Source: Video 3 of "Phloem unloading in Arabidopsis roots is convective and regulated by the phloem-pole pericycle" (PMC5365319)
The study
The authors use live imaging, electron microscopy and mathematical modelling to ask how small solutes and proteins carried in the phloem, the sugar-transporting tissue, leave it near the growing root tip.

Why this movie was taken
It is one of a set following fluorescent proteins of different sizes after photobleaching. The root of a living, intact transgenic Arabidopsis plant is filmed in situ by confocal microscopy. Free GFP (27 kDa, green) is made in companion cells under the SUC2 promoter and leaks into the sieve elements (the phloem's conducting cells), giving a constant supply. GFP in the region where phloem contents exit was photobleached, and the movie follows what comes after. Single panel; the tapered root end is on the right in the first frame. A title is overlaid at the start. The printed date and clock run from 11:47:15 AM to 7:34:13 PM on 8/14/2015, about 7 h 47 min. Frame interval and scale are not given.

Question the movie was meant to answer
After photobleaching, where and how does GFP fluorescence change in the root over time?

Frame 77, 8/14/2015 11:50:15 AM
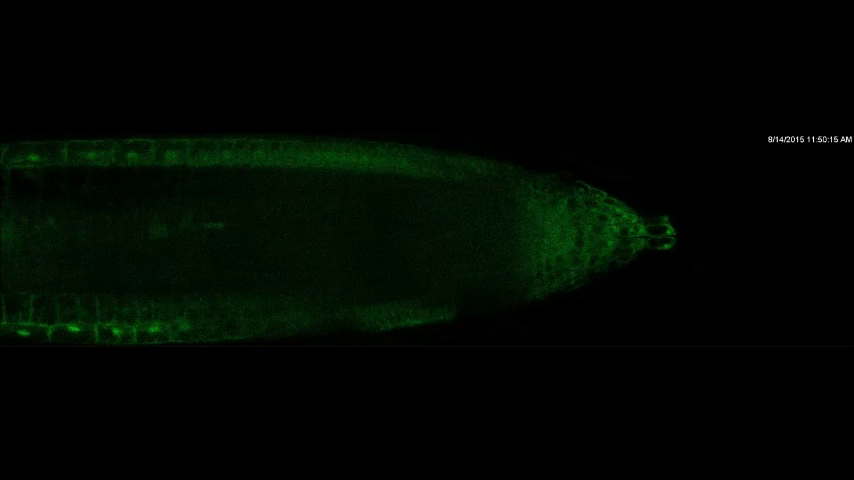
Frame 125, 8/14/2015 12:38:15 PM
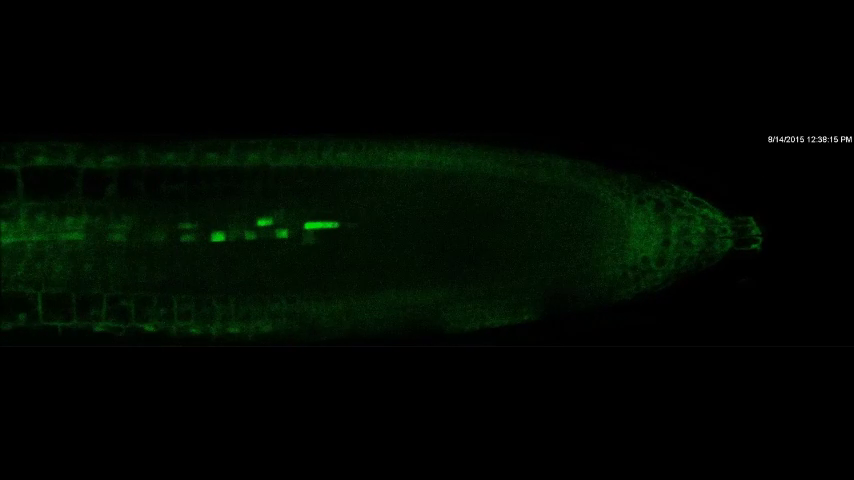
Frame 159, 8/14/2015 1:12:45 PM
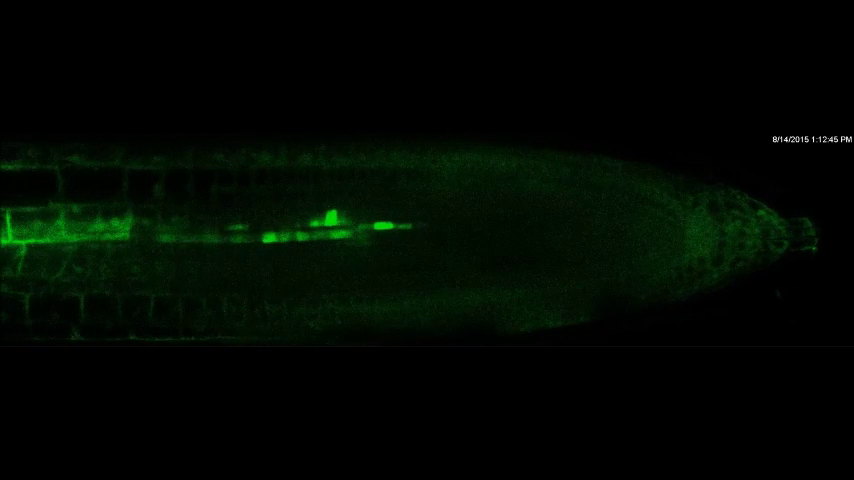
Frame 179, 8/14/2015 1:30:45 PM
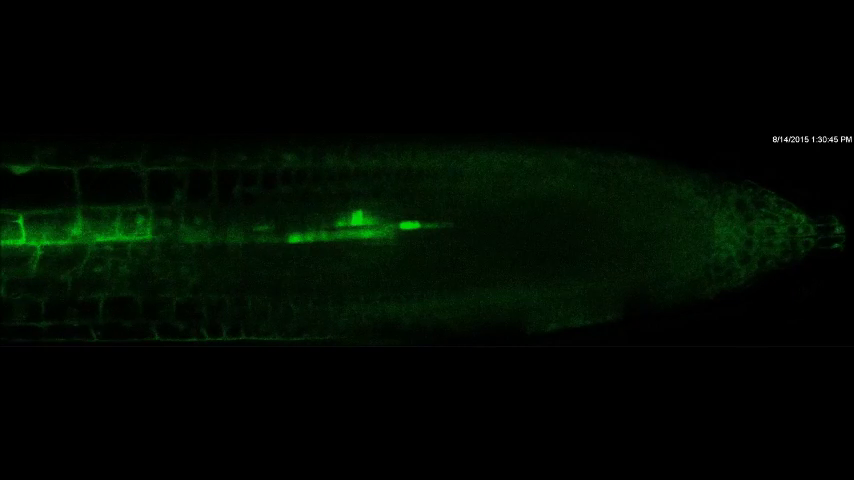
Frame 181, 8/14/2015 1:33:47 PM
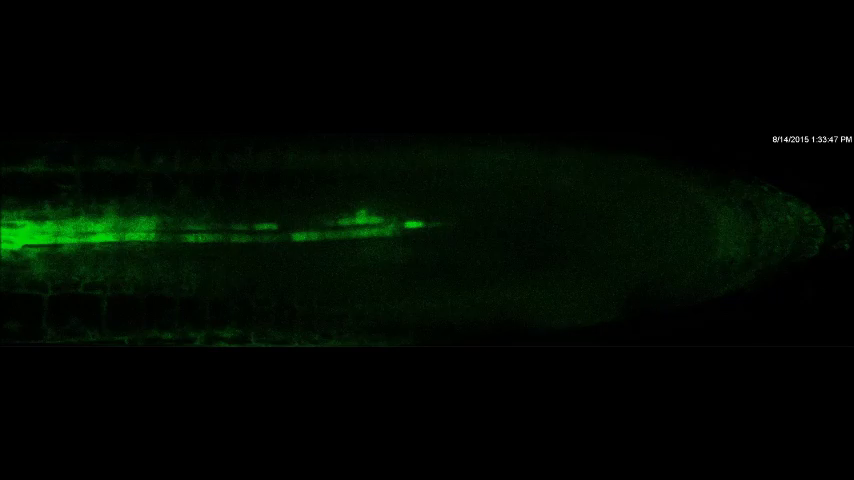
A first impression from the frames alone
Root elongation slows strongly about two hours into imaging, while GFP delivery continues. By eye from the contact sheets, the tip and the leading cell move about 1.5 units per minute until about 1:30 PM. From about 2:40 they move only about 0.6 units per minute (same arbitrary image units), so displacement falls to under half. The shootward cross walls, which first travelled with the tip, come nearly to rest. Growth sets both sink demand and dilution of GFP. The later haze and stele filling may therefore come partly from reduced dilution, not greater unloading. The cause is unknown: imaging light, earlier bleaching, mounting, time of day, or simply the end of drift. The notes record elongation throughout but not its slowdown.

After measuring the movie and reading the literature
Root tip slows; most visible tissue keeps stretching
In this one root the tip's advance really halves about 1 h 45 min into filming, yet the visible growing tissue as a whole keeps stretching at the same rate, with only a brief dip near the unloading cells, so reduced dilution by growth cannot explain the later GFP haze.

What cannot be tested comes first: the lost motion came from tissue outside the field, and there is no fixed landmark, so growth arrest and root sliding cannot be told apart here. This is one root in one movie.

A root advances because cells in its elongation zone stretch. Seen from mature tissue, the tip moves at the sum of that stretching, and each cell slows to rest as it leaves the zone. Walls coming to rest are expected; a slowing tip is not.

The tip does slow. Read against the printed clock, cap and leading cell move at about 1.55 px/min until roughly 1:30 PM and at 0.67-0.82 afterwards. Displacement scales with the clock interval. The fall begins near 85 min, before the acquisition restart at 106.5 min, and lasts to about 160 min.

The speed was lost mostly as a shared translation: 11 of 11 walls in the lower band lose 0.51-0.62 px/min, and 6 of 7 in the upper band lose 0.40-0.50. Meanwhile one 400 px block of visible tissue stretches at 10.5 %/h before and 10.2, 10.9, 11.6 and 9.6 after. Nearer the unloading cells, stretching did respond: 6.0 %/h before, a dip to 2.3 at 120-140 min, then 6.4, 9.8 and 11.9. A frame fixed to the tip agrees. Furthest back it fell from 22 to 12 %/h. Individual cells vary: at 200-270 min, 3 of 8 gaps were clearly faster, 3 unclear, 2 slower.

The reader's concern was dilution. Between 114 and 264 min, haze beside the leading cell rises from near its starting level to almost three times the grey level. The dip changes concentration by only a few per cent, and dilution afterwards increased. Reduced dilution is not supported. The haze does follow the slowdown in time, and some other link remains open.

For the lost push I give 50% to early arrest of the shootward elongation zone, as in water-stressed maize; 40% to sliding or relaxation in the chamber, favoured by jerky shared motion before 110 min; 10% to stage drift, weakened by a loose particle that stays still while the cap advances.

The paper quotes growth from the literature and reports none for its filmed roots; Fig 5 shows only still frames, Figs 2, 4 and 9 do not bear on it. Video 4 slows unevenly, Video 2 does not, Video 1 cannot say. Growth changes during imaging are known. The result is a caution that this root was not growing steadily, no challenge to the unloading finding.

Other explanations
1. Root sliding, or an upstream bend relaxing, over slow steady growth (about 40%). FOR: near-equal loss at 17 of 18 walls; jerky shared motion before but not after 110 min; block stretching unchanged. AGAINST: dip near the unloading cells and decline at 260-380 px are real growth changes sliding does not predict.
2. Stage or field drift (about 10%). FOR: shared translation. AGAINST: one loose particle in the medium stays at x 760-762 at 63-78 min while the cap advances about 20 px; also near 697-700 at 3-21 min, but faint and possibly held by compression. At other times it moves with the cap, so it is not a fixed mark.
3. Ordinary passage of cells out of a steady elongation zone: explains walls stopping in turn, not the halved tip speed.
4. The 1:33:47 restart or refocus as cause: coincident, but slowing starts 15-20 min earlier and lasts an hour; 3 of 3 later restarts lack it. A contribution is not excluded.
5. Reduced dilution makes the haze (under 5%): contradicted in size and, after 150 min, in sign.
6. Light or bleaching damage: possible trigger, untested.

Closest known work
PMC7186474 (opened, passages; nearest): in water-stressed maize roots elongation is maintained near the apex but progressively inhibited further back, shortening the growth zone. Same pattern as my favoured reading. Left as new: only that this may happen within about an hour, in an imaged Arabidopsis root while GFP is unloading, and that is not proven.
PMC3120859 (opened, passages): a light-sheet-imaged Arabidopsis root lost longitudinal expansion after 21 h; ageing or adaptation suggested, imaging not excluded. Later, and a fall in local expansion.
PMC5498147 (opened, passages): confocal-tracked roots grew 50-250 um/h, all slowing at night.
PMC10671601 (opened, passages): normal Arabidopsis zone 0.52 mm, peak 23.7 %/h, 0.1 mm/h.
PMC3620058 (abstract only): ammonium shortens the zone but also lowers elemental expansion.

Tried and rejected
My first draft said the unloading tissue 'never stops stretching'; finer bins show a dip to 2.3 %/h, and to -0.4 [-6.2, 5.1] in the part 460-580 px from the tip, so it was narrowed. I checked whether the later doubling came from the leading cell ageing away from the tip: tip-to-cell distance stays 430-438 px, so no. Automatic tracking of every wall peak merged neighbours; only clear walls used. Leading-cell track before about 60 min hops between filling cells and after about 400 min is lost. No conversion to micrometres. Restart as sole cause rejected with placebo splits. Videos 1 and 2 gave no usable strain profile.

